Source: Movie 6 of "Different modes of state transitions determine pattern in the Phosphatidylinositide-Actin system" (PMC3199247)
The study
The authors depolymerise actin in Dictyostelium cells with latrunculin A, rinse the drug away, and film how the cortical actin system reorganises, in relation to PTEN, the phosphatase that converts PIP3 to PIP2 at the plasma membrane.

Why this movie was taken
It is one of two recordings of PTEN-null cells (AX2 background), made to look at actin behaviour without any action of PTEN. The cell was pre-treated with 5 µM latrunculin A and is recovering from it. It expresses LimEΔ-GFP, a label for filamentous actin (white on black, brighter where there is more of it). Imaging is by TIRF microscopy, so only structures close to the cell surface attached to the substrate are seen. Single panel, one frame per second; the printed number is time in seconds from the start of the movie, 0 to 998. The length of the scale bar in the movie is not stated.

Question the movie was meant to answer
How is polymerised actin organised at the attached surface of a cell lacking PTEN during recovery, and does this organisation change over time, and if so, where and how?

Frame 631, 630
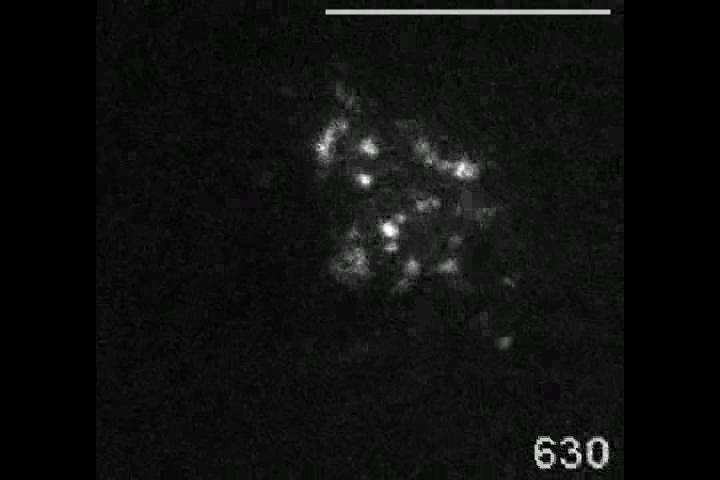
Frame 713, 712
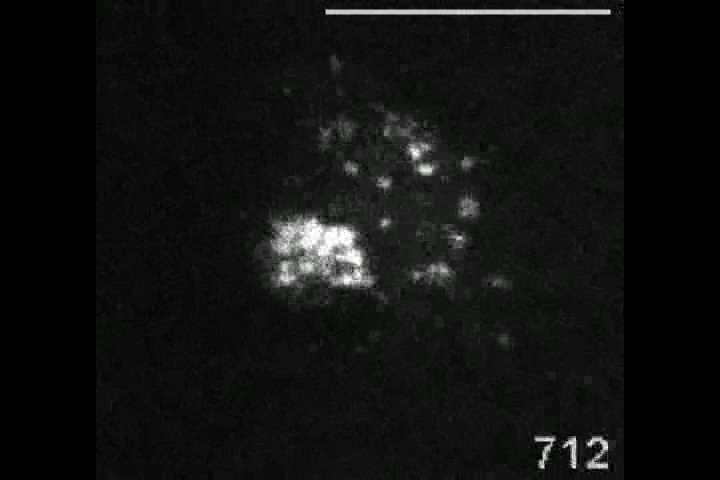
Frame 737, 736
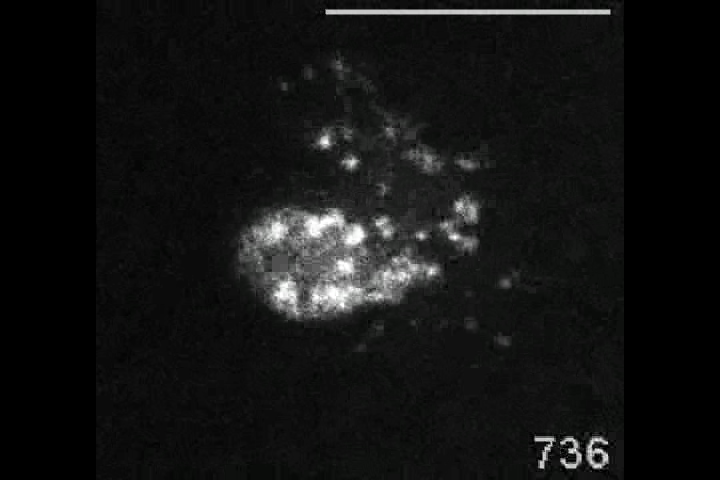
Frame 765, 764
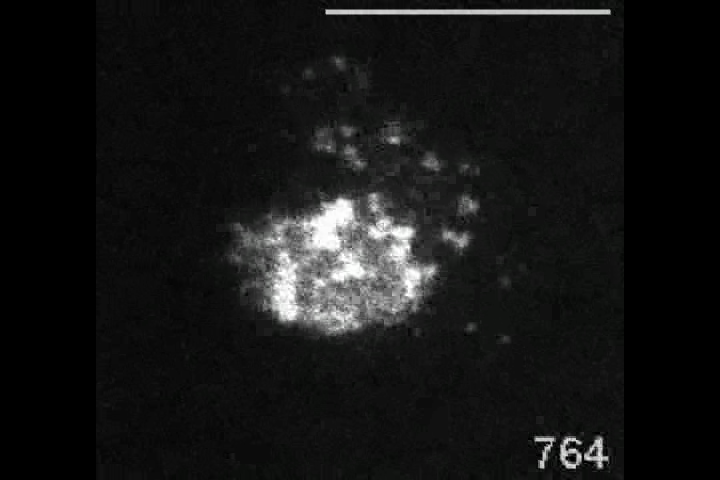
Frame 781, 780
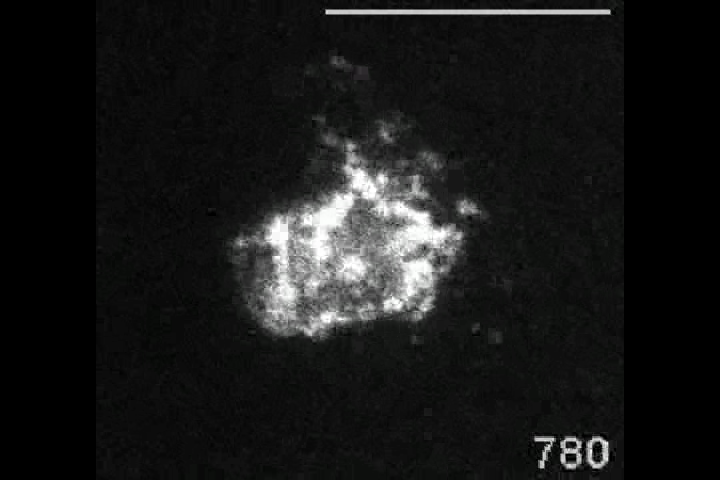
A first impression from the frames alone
Without PTEN, patch-only actin switches to one expanding ringed domain that finally occupies the entire visible attached surface. Seen: about 600 s of separate patches, then one dense domain from 644-712 s that becomes rim, belt and centre. By about 956 s almost no patch-bearing cortex is left outside the rim. Known: in other recovering cells, actin waves border PIP3-rich membrane [PMC2851664]. Inference: rim formation does not need PTEN. PTEN may instead help keep an external patch-bearing territory, so that without it the active state runs to the cell edge. The movie has no control for this second point.

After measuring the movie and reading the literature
Actin ring fills cell underside without PTEN
In a recovering amoeba lacking PTEN, scattered actin spots give way to one actin wave that spreads to the edge of the attached surface and hollows out in the middle, but the source paper already reports this and shows cells that have PTEN doing the same.

What cannot be tested here: the movie has no PIP3 sensor or membrane dye, and the paper's movies opened give only 2 PTEN-null and 3 PTEN-bearing cells, too few to compare frequencies.

What is seen. For about ten minutes this PTEN-null cell shows only separate actin clusters. At 650-670 s a small loop forms at the lower-left border, fills by about 700 s and spreads. The enclosed domain grows from 9.9k px at frame 713 to 94.8k px at 989; its core floor falls from 105 to 7 grey levels while the rim stays at 71-87. It finally encloses 0.90-0.95 of the visible footprint across three thresholds. No frame repetition or background change explains this. The observation is confirmed, but spots persist inside the dark centre (1-8 per frame), and the footprint itself grows.

Does it repeat, and is it absent with PTEN? Near-complete coverage occurs in 2 of 2 PTEN-null cells and 2 of 3 PTEN-bearing cells. Null Movie 5 nearly fills, returns to patches only, fills again and breaks up, so filling is not an endpoint. Movie 4, a PTEN-GFP rescue of a null strain, loses its PTEN-rich external area to below 5% of the footprint in 49% of usable frames. The AX2 cell of Movies 2-3 is filled, then retracts. The exception is Movie 1, a short clip of a shrinking domain. Also on the other side: measured by actin, Movie 4 coverage exceeds 0.75 repeatedly but 0.85 only briefly at the lowest threshold, lower than the nulls; scaling differs, so a modest effect of PTEN on extent is not excluded.

Interpretation. Rim formation without PTEN is supported. That PTEN keeps the active state from reaching the edge is contradicted as an all-or-none rule. Cause of the central clearing is untested in nulls; in Movie 4 the PTEN-channel background does not fall with actin (145 frames), against lift-off there.

Source paper. Figure 5D-F uses this movie and marks arrival at the perimeter. The text says waves cross the entire attached surface, citing this file, and calls the toroid PTEN-independent. Figure 4 says the same of a PTEN-expressing cell. What nulls lose is regular periodicity. A wild-type basal wave across the entire footprint is also reported in PMC5154761.

Left over. A third cortical state in the centre is weak: in the main movie the part of the hole overlapping earlier patch cortex is no dimmer than that cortex; only Movie 5 and the newly covered left part are dimmer, and lift-off fits as well.

Verdict: real, fully in the source paper; the added PTEN inference is not supported.

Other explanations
(a) PTEN guards an external territory and its loss allows filling: about 4%. For: 2 of 2 nulls fill, Movie 1 does not, slightly higher coverage values in nulls. Against: 2 of 3 PTEN-bearing cells fill, one of them a PTEN-rescued null; Figure 4 legend; wild-type Ax2 basal wave across the whole footprint (PMC5154761).
(b) Permanent endpoint: about 2%. Movie 5 nearly fills (0.73-0.86 at its first peak, by threshold), returns to patches (<0.1 at 413-625), fills again and breaks up. The main movie just stops.
(c) Dark centre is lift-off from the TIRF field: about 15% in the nulls, where it cannot be tested (single label). In Movie 4, over 145 toroid frames the actin centre/mid ratio is 0.45 (frames were selected for <0.6) while the PTEN-channel ratio is 1.08 (IQR 0.98-1.23), against lift-off there.
(d) Scaling, bleaching or splicing: under 2%.

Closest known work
PMC3199247 (opened; source): the same movie and description, with PTEN-expressing control. Nothing in the observation is left as new.
PMC5154761 (opened, passages): wild-type Ax2 basal wave spreads across the entire footprint; PTEN-null active-Ras domains do not expand correspondingly and stay ringed by SCAR. Same coverage with PTEN; different preparation and imaging.
PMC3669376 (opened, passages): model of waves in PTEN-deficient Dictyostelium; waves stall at an imposed PTEN region. Nearest to the reader's PTEN idea, but a simulation.
PMC2851664 (opened, passages): waves border PIP3-rich membrane in AX2; no PTEN-loss or full-coverage test in the passages read.

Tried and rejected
Filling as specific to PTEN loss: rejected by Movies 4 and 2-3. Filling as an endpoint: rejected by Movie 5. Hollow centre as a distinct state: main-movie overlap test came out against it. Lift-off: disfavoured in Movie 4 only. A 6-grey-level footprint threshold was swamped by uneven background and replaced by a plane-corrected one. Black frames in Movie 4 (about 511-565) excluded. Five searches found no experimental paper claiming that PTEN preserves a wave-free basal margin.

